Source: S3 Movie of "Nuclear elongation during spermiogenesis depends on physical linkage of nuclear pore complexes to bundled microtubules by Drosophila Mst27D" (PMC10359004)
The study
The authors examine how the round nucleus of the early fruit fly spermatid becomes a thin needle, and test what the spermatid protein Mst27D and the microtubules near the nucleus do in it, using live imaging, mutants and cultured cells.

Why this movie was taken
It is part of the basic description of microtubules in control cysts with normal Mst27D. Cysts (groups of interconnected germ cells) were released from dissected testes and filmed in culture medium at 25°C on a spinning disc confocal. The only marker is EGFP-β-tubulin (white), which labels microtubules; nuclei are not labelled. Single panel, maximum intensity projections. Three different cysts of successively later stages are joined one after another, the first starting at exit from meiosis II, so expect abrupt changes of cyst. The caption gives 1 min intervals, the methods 90 s for the related figure. The printed clock (h:min:sec) runs from 0:00:00 to 26:32:30; how it relates to real age across the joins is not stated. Scale bar 20 µm.

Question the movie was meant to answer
How are microtubules arranged in spermatid cysts after meiosis, and how does this arrangement change over time?

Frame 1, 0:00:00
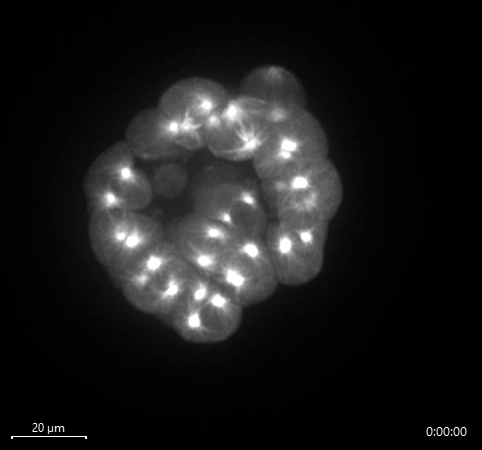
This cyst holds sister germ cells descended from one founder, and incomplete cytokinesis keeps them joined by cytoplasmic bridges, so they develop nearly in step. In *Drosophila*, 16 spermatocytes complete two meiotic divisions to give 64 round spermatids. Each spermatid nucleus then keeps one centriole, which becomes the basal body of the flagellum. Microtubules later extend along the growing tail and gather along one side of the nucleus, where they are thought to help shape it into a needle. The movie follows this rearrangement with EGFP-β-tubulin in cysts with normal Mst27D; nuclei appear only as areas that exclude tubulin.

Here the cells still have a division-type array. Most carry two intense asters, dense microtubule foci with short radiating fibres, and in several cells these flank a rounded, darker area that is probably the nucleus or the chromosome-containing spindle region. A few cells near one edge of the cyst have longer bundles sweeping out from an aster, suggesting spindle assembly. The movie is described as starting at exit from meiosis II, but paired asters look more like cells still entering or undergoing a meiotic division, and one frame cannot settle which. No tail or one-sided perinuclear bundle is visible yet.

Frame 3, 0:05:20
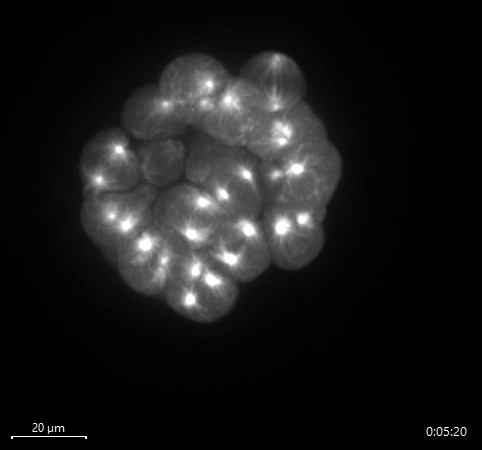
The cells are still rebuilding their microtubules for division, and they are not all doing so in step. At the cyst edge, one cell whose two polar asters were faint now has fibres running pole to pole, with a stronger central bundle, which makes it a clear bipolar spindle. Part of this gain could come from the cyst settling into better focus. In a cell on the opposite side, the two asters remain far apart and send fibres inward, probably an earlier spindle. Most others keep two compact asters beside a tubulin-poor nuclear area.

The neighbour of the spindle cell did the reverse. Its long sweeping bundles broke into a loose meshwork and one aster faded, so my earlier reading of spindle assembly there is weakened; microtubule turnover or rotation of the cell could explain it. The spindle cell is about 16-17 µm wide with poles about 13-14 µm apart, close to the size of cells entering anaphase II in a companion movie of this study, so this is probably meiosis II. Fewer cells than the 32 expected are clearly visible, but others can lie hidden above or below them. No furrow is evident.

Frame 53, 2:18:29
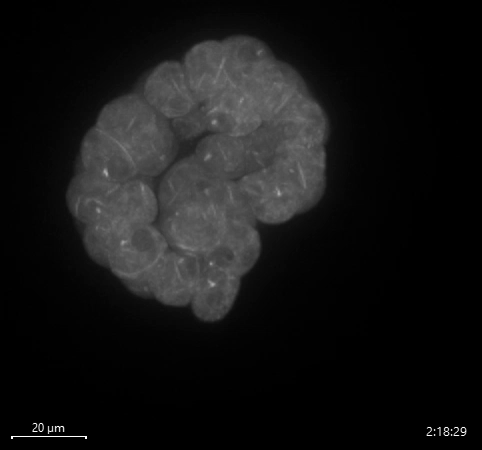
The cyst has completed a meiotic division and dismantled its division array. By 0:26 many cells held bipolar spindles with strong central bundles, and over the next 20 minutes several stretched and pinched. By 0:50 a joined pair had asters at its far ends and a bright central spindle at a tight waist: late telophase with cytokinesis. A few neighbours showed cages or radial fibres around a central ring, probably the same kind of spindle seen end-on, so they need not be at another stage. From about 1:00 the central-spindle remnants and asters shrank, and the foci kept fading to 1:57, most likely because the centrosomes lost nucleating material as cell-cycle kinase activity fell. Bleaching may add to the dimming, but tubulin also became more evenly spread. In parts of the cyst the outlines between round daughters grew hard to see, leaving broad lobes with more than one focus; bridges may have widened, or cells overlap.

Now many cells have diffuse tubulin and sparse, separate bundles, some curving along the cell edge. In several, a weak focus lies close to a round tubulin-poor nucleus, plausibly the future basal body. No second spindle formed in the roughly 90 minutes after division, which fits meiosis II and new round spermatids. No tail or one-sided nuclear bundle is evident.

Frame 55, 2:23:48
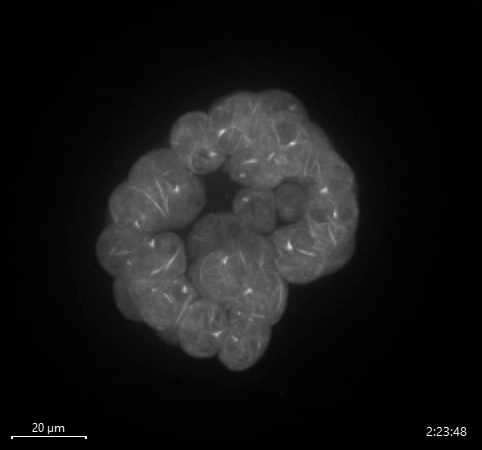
The young spermatids probably did not change much here, but their microtubules can now be read more clearly. Many cells across the cyst show a sharper focus and crisper bundles within one frame interval, just as the whole cyst shifts position, so refocusing explains this better than a synchronized burst of polymerization. It also means I probably overstated the earlier fading of the foci, some of which was likely loss of focus.

Many cells now show a single dominant compact or wedge-shaped focus, several beside a round tubulin-poor area. That fits one centriole per spermatid, docked at the nucleus as a basal body, though the mitochondrial mass (nebenkern) of an early spermatid could also exclude tubulin. Other microtubules form straight or gently curved bundles, often with no visible link to the focus, so they may be released from it or nucleated elsewhere. Their positions changed between frames, suggesting a still-dynamic array. No tail or one-sided nuclear bundle is evident.

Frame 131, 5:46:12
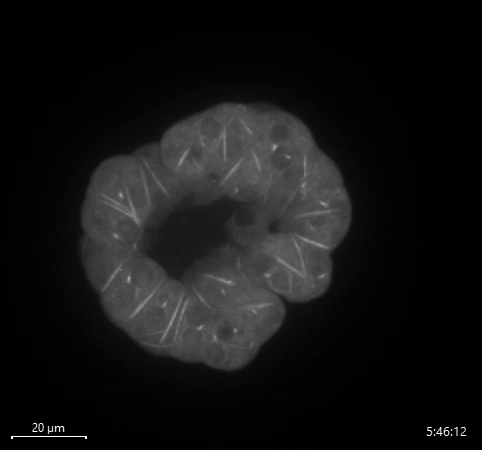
The young spermatids have consolidated their sparse microtubules into fewer, longer, straighter bundles, apparently independent of the basal body. By 3:30 one cell's bundle stretched roughly 10 µm across it. A similar bundle was there in every later view, so the shifting array I described earlier had become more stable, probably through crosslinking and slower turnover. By now many cells have such rods, several running between the outer and inner faces of the cyst, some paired. The presumed basal-body foci stay small and separate, often beside round tubulin-poor areas. In one cell the bundles converge on the inner edge, away from the focus, unless projection overlap creates this. In other work, γ-tubulin is found on spermatid mitochondria, where a centrosomin variant helps microtubules assemble (PMC7765066), a possible source here.

The outlines between neighbours also softened, and the cyst smoothed into an open ring of larger lobes, several holding more than one focus. The cells may be flattening through adhesion or relaxation after division, or partly merging through widened bridges in culture; without a membrane marker these cannot be separated. The rods may support later elongation, but the cells are not yet elongated, and no tail or one-sided nuclear bundle is evident.

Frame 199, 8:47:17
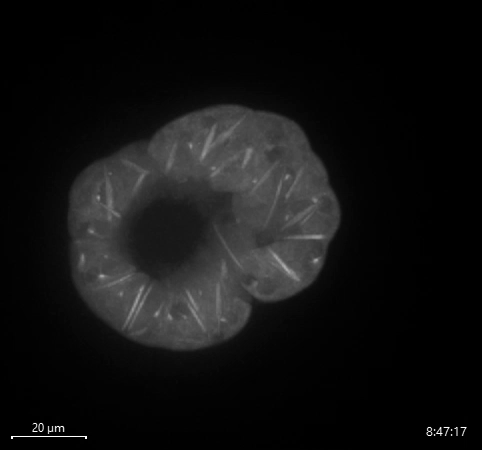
The spermatids keep their long-lived rigid bundles and are still adding to them. One cell's parallel pair keeps its spacing across these three hours, while rods elsewhere tilt or swing. Until about 7:40 the rods became more prominent: they covered roughly 1.4 times more of the cyst, and the longest grew from about 9 to 12-13 µm, with some broader and tapered. They then levelled off. Slow polymerization or bundling of neighbouring microtubules would explain this, although overlap, focus and tilting also change a rod's apparent length. Paired rods might flank the nebenkern, but mitochondria are unlabelled.

The bundles that seemed to converge at the inner edge of one cell became an X by about 6:47, so I should not read that meeting point as a fixed nucleation site.

The presumed basal-body foci persist, several wedge-shaped beside round tubulin-poor areas, with no lasting outgrowth. The cyst's outer surface smooths and its irregular cavity becomes nearly round, probably through tension or fluid pressure. Clear tails and one-sided nuclear bundles are still missing, so these rods precede visible elongation here.

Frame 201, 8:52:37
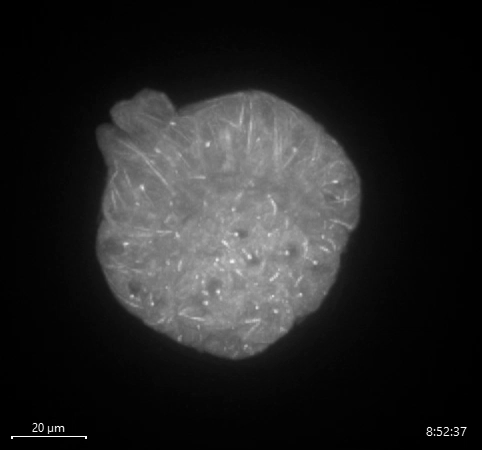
The view now jumps to a different, later cyst, so the difference from the last frame isn't development within one interval. The first cyst's rods had barely moved just before the join.

These spermatids have kept the two-part arrangement: compact foci and separate bundles. Several foci sit right against small round tubulin-poor areas, strengthening the reading of a basal body docked on each nucleus. Toward the cyst's edge, thin bundles run long and roughly parallel within neighbouring groups, suggesting that cells are aligning their microtubules before or during early elongation. In the middle, many bundles appear short and beaded, probably because they run steeply through the imaging depth and are foreshortened in projection.

Foci are denser in the middle and on the side away from the lobed edge, which might mean nuclei are gathering toward one end. One curved bundle lies close to a presumed nucleus, but overlap could explain it. Tails remain unclear.

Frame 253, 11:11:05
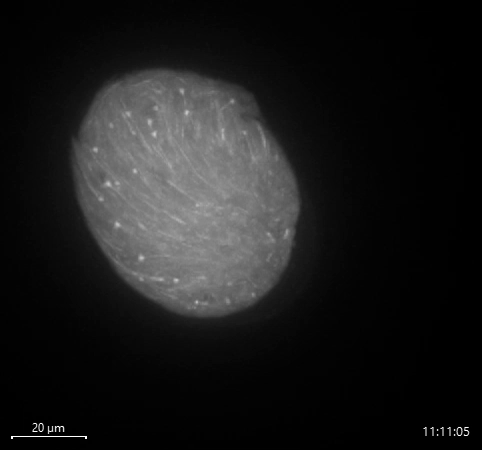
The spermatids now show a shared polarity, with basal bodies toward one side of the cyst and long microtubule bundles running away from them. The cyst tumbled throughout. When its nuclear face turned into view, at 9:03 and again from 9:27 to 9:37, many small round nuclei appeared, most with one focus at the rim, which strongly supports one docked basal body per nucleus. Further turning replaced short, beaded bundles with long, nearly parallel ones, supporting my view that the short ones were foreshortened. Much of the apparent lengthening is therefore probably a side-on view, though growth may add to it.

Groups of spermatids repeatedly bulged out of the cyst as rounded lobes carrying bundles and some foci (9:03, 9:27, 10:36, 10:49), and each bulge was gone within roughly 3-8 minutes; the waist at 10:47 was as brief. Contraction of the unlabelled somatic cyst cells, squeezing germ cells through a weak place in the sheath, could do this. By 11:11 the cyst was a smooth oval, narrower than at the start but no longer, so lasting elongation is unproven.

Foci now line an arc along one flank, and a few seem to continue into thin fibres. These could be early axonemes, the flagellar cores, or cytoplasmic bundles overlapping in projection. One-sided nuclear bundles remain unclear.

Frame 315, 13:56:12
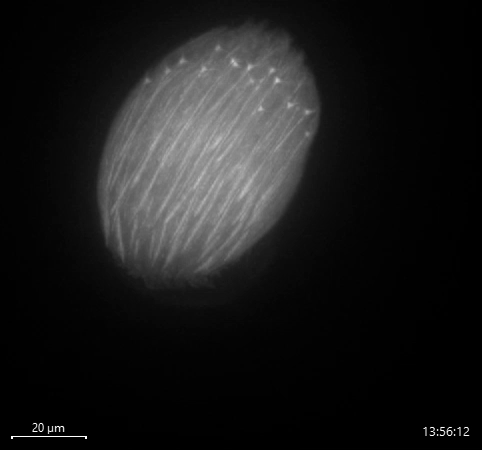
The spermatids are now clearly polarised along one axis, but lasting lengthening of the cyst is still small. The cyst bent sharply around 11:37, with a lobe of heads pushed out on one side, then rounded up to about 69 × 62 µm by 11:58. It stayed compact until 12:46 and became an oval of about 75 × 56 µm by 13:18, changing little afterwards. That is about the length it had at 11:11, and its axis turned by some 60° meanwhile, so rotation and shape recovery explain much of the change. The basal-body foci, earlier spread along a flank, now form a band near one end, probably through turning of the whole cyst as well as nuclear gathering.

Bundles became longer, straighter and more evenly spaced, most reaching toward the far end. They probably grow and slide within each elongating cell, with mitochondria extending alongside as known from other work. Several foci are triangular and a few appear continuous with a bundle, as expected for early axonemes, but projection cannot separate these from cytoplasmic microtubules. Both cyst ends look ruffled, possibly cyst-cell or spermatid protrusions. One-sided nuclear bundles remain unresolved.

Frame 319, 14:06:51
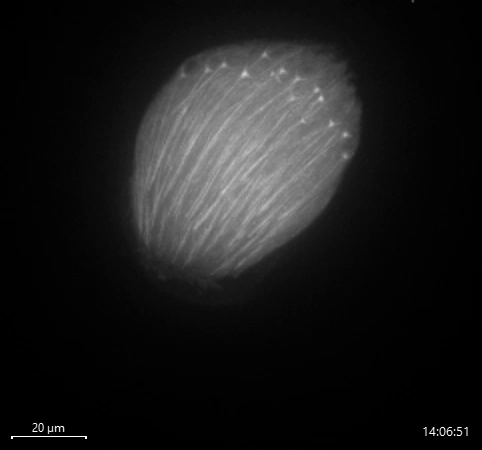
The spermatid bundle is being bent and reshaped as a unit, while its internal order holds. Between 13:58 and 14:01 the cyst swung by a little over 20°; it was back by 14:04 and about 10° past its earlier direction by 14:06, too quickly for tubulin growth. It is now broader toward the basal bodies and tapers toward the tails, so the long microtubule bundles bow into arcs and converge there without obvious breaks. They therefore behave as flexible cables moving with the cells. Contraction of the unlabelled cyst cells could cause the bending, but drift or release from the dish could too.

The basal bodies keep their band throughout, as if the spermatids are held side by side. In the upright view several triangular foci ran into long bundles, strengthening but not proving the early-axoneme reading. At the flank, a round tubulin-poor area, probably a nucleus, lies on the head side of its focus, opposite the tail. Fine fibres also extend past the foci, but they could belong to overlapping or cyst cells, and one-sided nuclear bundles remain unresolved.

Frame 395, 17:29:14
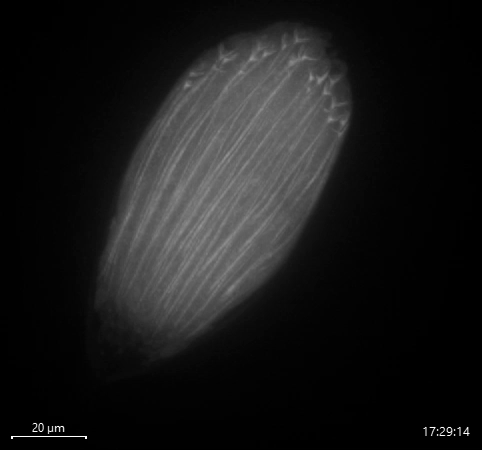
The spermatids are elongating in parallel and building microtubules on the nuclear side of their basal bodies. The cyst drew out steadily from roughly 77 to 99 µm, about 6-7 µm per hour, while its width hardly fell. Its long bundles stayed aligned and now span nearly 80 µm, up from about 57 µm, with little overall turning. This makes real growth or sliding of tail microtubules likelier than a change of view, although bundle ends are hard to trace.

At the head end, the compact triangular foci opened into clear Y shapes by about 15:13, and their arms then lengthened to several micrometres. Some arms now border round tubulin-poor areas, probably the nuclei, as expected if perinuclear microtubules grow from around each basal body. That strengthens the nuclear reading of the fibres past the foci. In companion movies of this study with labelled chromatin, similar V-shaped arms lie over one face of a still-round nucleus, and other work places these microtubules in the dense complex on one side of it (PMC7765066). The arms here are therefore probably strands of a one-sided cup, though this movie alone cannot show it. The nuclei still look round where visible, so this array apparently precedes obvious needle shaping.

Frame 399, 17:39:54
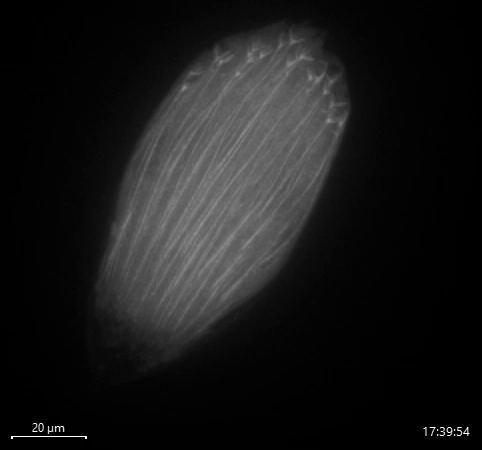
The spermatids hold their arrangement over these ten minutes, with no clear growth or reshaping. At the earlier pace of roughly 7 µm of tail-bundle lengthening per hour, only about 1 µm would be expected now, too little to separate from the cyst's slight sway.

That steadiness still tells us something. The same Y-shaped arrays stay recognisable at the head end, with similar arm angles and lengths, and a closely spaced pair of tail bundles persists between them and the tails. Single dynamic microtubules can grow or shrink by micrometres within minutes, so these arrays are probably bundled and anchored at the basal bodies, though tubulin could still be exchanging inside them. On one flank, arms continue to border round tubulin-poor areas about 4-5 µm wide, consistent with a stable cradle around still-round nuclei. Whether that cradle is one-sided remains unresolved.

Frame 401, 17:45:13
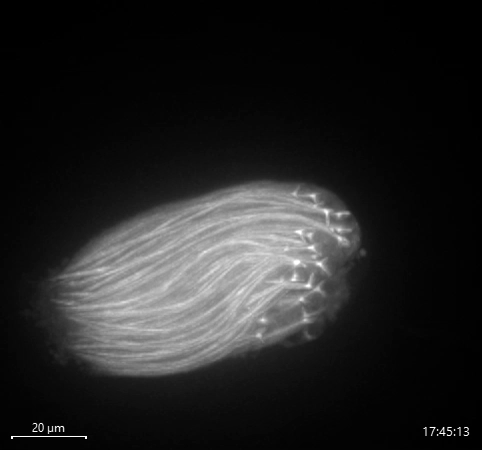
These spermatids belong to the third cyst, not the one we were following: the previous cyst was essentially unchanged at 17:42:33, so nothing here developed within one interval. The new cyst is described as later, yet it is only about 80 µm long against more than 100 µm before, so cyst length alone is a poor guide to stage. Its tail microtubules appear more densely packed and run in smooth S-curves, perhaps because the elongating tails are buckling inside a compact or contracted cyst, though a twisted cyst would look similar.

The basal bodies again cluster at the head end, with V-, Y- or T-shaped arms reaching away from the tails. Finding these arms in a second cyst makes them a likely regular feature of this stage. Several border round tubulin-poor areas about 5 µm wide, and one curves around its edge like a cup. The nuclei therefore still look round, and the perinuclear array still seems to precede needle shaping.

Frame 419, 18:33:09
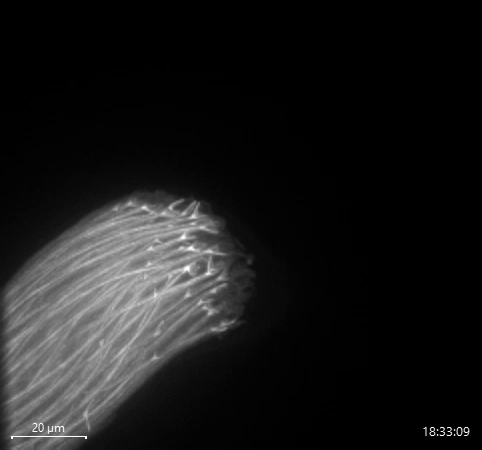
The spermatids are being bent and sheared past one another within the cyst, with most basal bodies staying near the head end. By 17:47 the heads had split into two groups on either side of a deep notch. The notch closed by 17:53, leaving a broad head end, then opened again at 18:01 while the bundles beside it curved sharply, and was gone by 18:04. That speed and reversibility point to contraction, perhaps by the unlabelled cyst cells, rather than microtubule growth. The S-curves I described at 17:45 partly relaxed, so they were probably mostly mechanical.

One basal body on the flank fell behind the nearest head-end corner, from roughly 30 to 45 µm, with an arm pointing tailward. It may be a misoriented spermatid carried by sliding neighbours, though cyst turning could exaggerate the gap. Bundles near it now cross obliquely.

Arms at other basal bodies persist, and one array nearly encircles a round tubulin-poor area, probably a still-round nucleus. The tails have left the field, so elongation cannot be judged.

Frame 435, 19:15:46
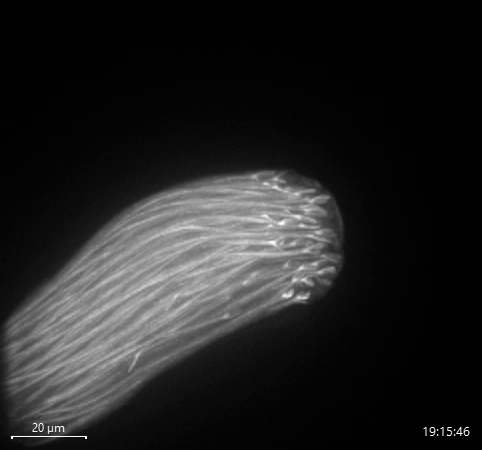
The spermatids are bringing the microtubule arrays at their heads into line with the cyst axis, and the arms of many arrays are closing toward each other. Many arms that splayed as V or T shapes at 18:33 are now closely paired, narrow or loop-like and point headward. This developed gradually and was already clear at 19:07, when the head end had swung back, so swaying alone does not explain it. The array that nearly encircled a round tubulin-poor area now outlines a longer oval. In companion movies of this study with labelled chromatin, such arms lie on one face of the nucleus and join into a single bundle as the nucleus narrows. The oval gap here could therefore be the space between two closing strands rather than the whole nucleus, and it is only indirect evidence for nuclear elongation. Lateral squeezing could also align the arms.

The head end narrowed from roughly 43 to 34 µm and became a smooth dome, and the obliquely crossing tail bundles straightened, probably as packing or cyst-cell tension pulled the spermatids into register; bending of the cyst in the last view exaggerates the narrowing. The flank straggler still lies about 45 µm behind the nearest head-end corner, so its lag has been neither corrected nor clearly increased.

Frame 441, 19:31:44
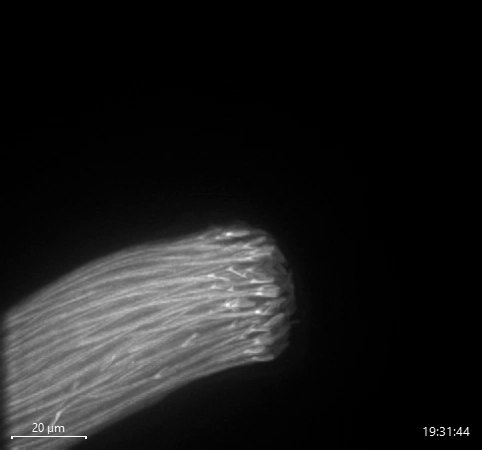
The spermatid heads on the straggler's flank slid forward relative to the stragglers, while the cyst bent as a unit. The cyst first shifted by about 20 µm within one frame interval, carrying stragglers and tail bundles together, so this was displacement rather than shortening. Over the next several minutes the far straggler's lag behind the nearest corner grew from roughly 45-50 to almost 60 µm. A second lagging focus also fell behind, yet the spacing between the two barely changed, and the opposite corner hardly advanced. This suggests neighbours shearing past them as the cyst bends, though tilt could contribute.

Several perinuclear arrays now look like narrow fingers with nearly parallel sides and a darker gap between two strands, as expected if the strands of each one-sided array are coming together along the nuclear surface. That would accompany nuclear lengthening, but it does not show the nucleus itself. Others remain open V shapes, so the spermatids are not fully synchronous. The smooth head dome became ragged by 19:29 and is now blunter with fine projections, possibly as the somatic head cyst cell remodels or loosens.

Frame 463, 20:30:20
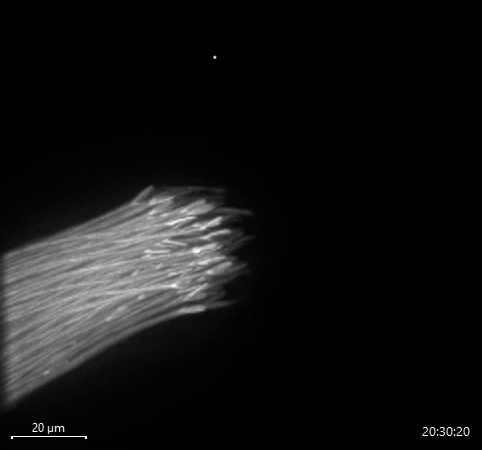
The spermatids are continuing to remodel their head arrays, as the cyst end opens and closes like a loose brush. More arrays are now slender, closely paired strands or spindle-shaped fingers, several about 6-8 µm long and up to 2 µm wide with a darker gap between strands. This fits perinuclear strands bundling along one face of each nucleus, although some V shapes persist and the nuclei are unlabelled.

The cyst swung one way and back by 19:50. After advancing about 8 µm it then jerked back by roughly 30 µm in the single interval ending at 20:06, and settled. Head arrays kept their form and a lagging focus apparently moved back with them, which favours pulling or drift of the whole cyst over tail shortening.

By 20:11 thin, dim fibres curved around one flank of the heads like a hood; by 20:16 they had straightened into free tips, by 20:24 they arched over the heads again, and now separate tips once more project several micrometres beyond the brighter arrays. This back-and-forth suggests the head cyst cell repeatedly loosens and re-covers the heads, but the fibres could also be the spermatids' own forward-reaching microtubules. Tail bundles remain continuous, so the disorder is mostly confined to the heads.

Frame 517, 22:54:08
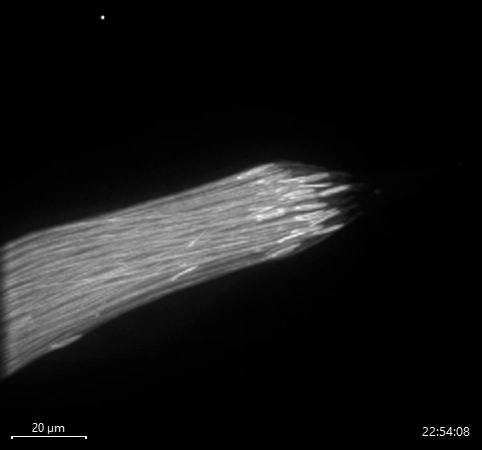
The spermatids are drawing their heads into a tighter, more tapered bundle while the perinuclear arrays keep narrowing. The loose brush at the head end closed into a dome by 20:54, with dim fibres curving over the heads. The head end then narrowed gradually from roughly 33 to 25 µm. The cyst also bent into a shallow S by 21:58 and straightened again within about 15 minutes, without disturbing the order of its bundles. From about 21:42 a faint strand leads forward from the tip, now over 20 µm long; it is probably an extension of the head cyst cell, which in other work encloses the spermatid heads.

Heads advanced nearly 30 µm. Lagging arrays moved less, so shearing or elongation adds to whole-cyst displacement, though the tail ends are out of view.

Many arrays are now slim, axis-aligned rods about 7-8 µm long. One straggler's array, a double-stranded loop at 21:42, became needle-like by 22:06. Joining of its strands into one perinuclear bundle could explain this, as in companion movies of this study where such joining goes with nuclear narrowing, but so could a flattened array turning edge-on.

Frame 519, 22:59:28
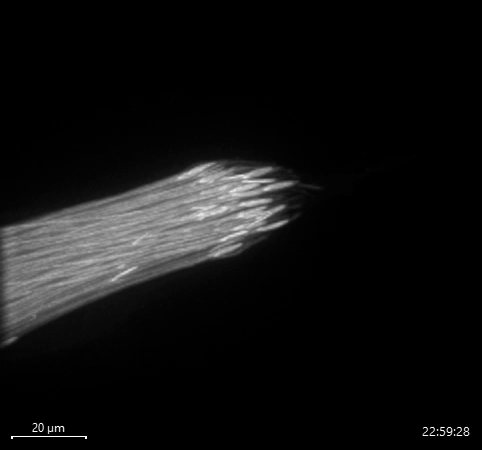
The spermatid bundle was pulled or pushed about 15 µm tailward as one unit, with no clear growth or loss of microtubules. Nearly all of this happened by 22:56, after which the cyst almost stopped. The heads, both needle-like stragglers and the straggler farther down the flank moved together, changing their spacing by only 1-2 µm, so the shear between neighbours paused. Cyst-cell contraction, bending farther tailward or drift could each cause this. It also reverses about half of the earlier advance of the heads, so little of that advance can be read as elongation.

The faint leading strand moved back with the heads, which supports its attachment to the head end. A short, distinct fibre of about 6 µm now projects beside its base; its tip moved like an earlier dot there, so it may have rotated into view rather than grown.

The perinuclear arrays remain aligned with the cyst axis. A flank array still shows two strands with a darker gap between them, so not every array has closed into a single bundle; the strands may share one face of the nucleus, and the gap need not be the nucleus itself.

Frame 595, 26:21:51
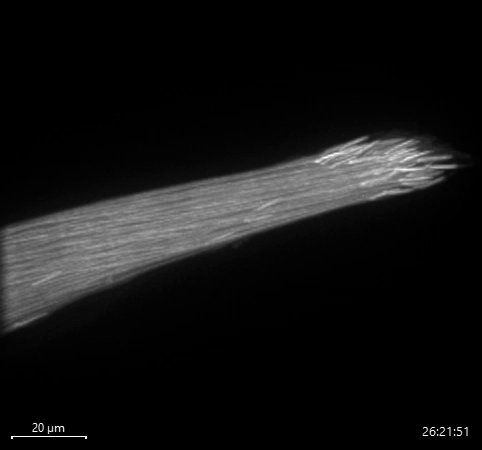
The spermatids are now closing their head arrays into needles while the cyst draws out and its cells slide past one another. After a brief retreat by 23:34, the heads advanced about 50 µm, fastest before 24:06 and then steadily slower. Whole-cyst displacement cannot explain all of this: the nearest straggler fell from about 42 to 50 µm behind the tip, and the gap from the tip to a far flank straggler rose from roughly 90 to 120 µm, although that array left and re-entered the view. The head end also narrowed from about 24 to 17 µm. Growth and sliding of tail microtubules probably drive this, with cyst-cell squeezing possibly helping.

Most remaining broad or double-stranded head arrays became single, straight rods. Typical widths fell modestly, from about 1.2 to 0.9 µm, mostly by 24:00 and close to what this imaging can resolve, while lengths stayed near 7-10 µm. Because so many arrays changed, turning edge-on is now a weaker explanation than microtubule bundling beside narrowing nuclei. In a companion movie of this study the perinuclear array and the nuclear-envelope-associated Mst27D signal do end as one thin rod, though nuclei are unlabelled here. Dim fibres still hood the heads, probably marking the head cyst cell.

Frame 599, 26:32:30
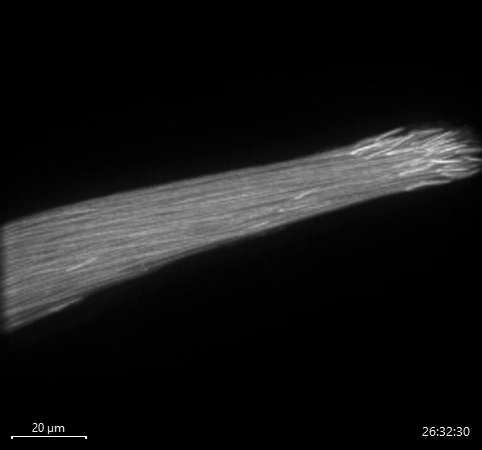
The spermatid bundle slid about 10 µm headward as one unit, with no measurable elongation. It barely moved until 26:29:50, and nearly all of the shift came within the next 2 min 40 s. The heads, the nearest straggler and both far flank arrays moved together, keeping their spacing to within about 1 µm, so growth or sliding between neighbours cannot explain the jump. Straightening of the unseen tail region, cyst-cell contraction or drift probably moved the whole cyst. Similar jumps may have contributed to the earlier 50 µm advance, so the widening gaps between arrays remain the better evidence for shear or elongation.

The perinuclear arrays kept their length, narrow form and relative angles through this movement, as expected of crosslinked bundles anchored near the basal bodies. The most advanced tips have left view. The cyst ends with long parallel tail microtubules and needle-like head arrays; without a nuclear label, their one-sidedness and the nuclear shape itself remain unproven.

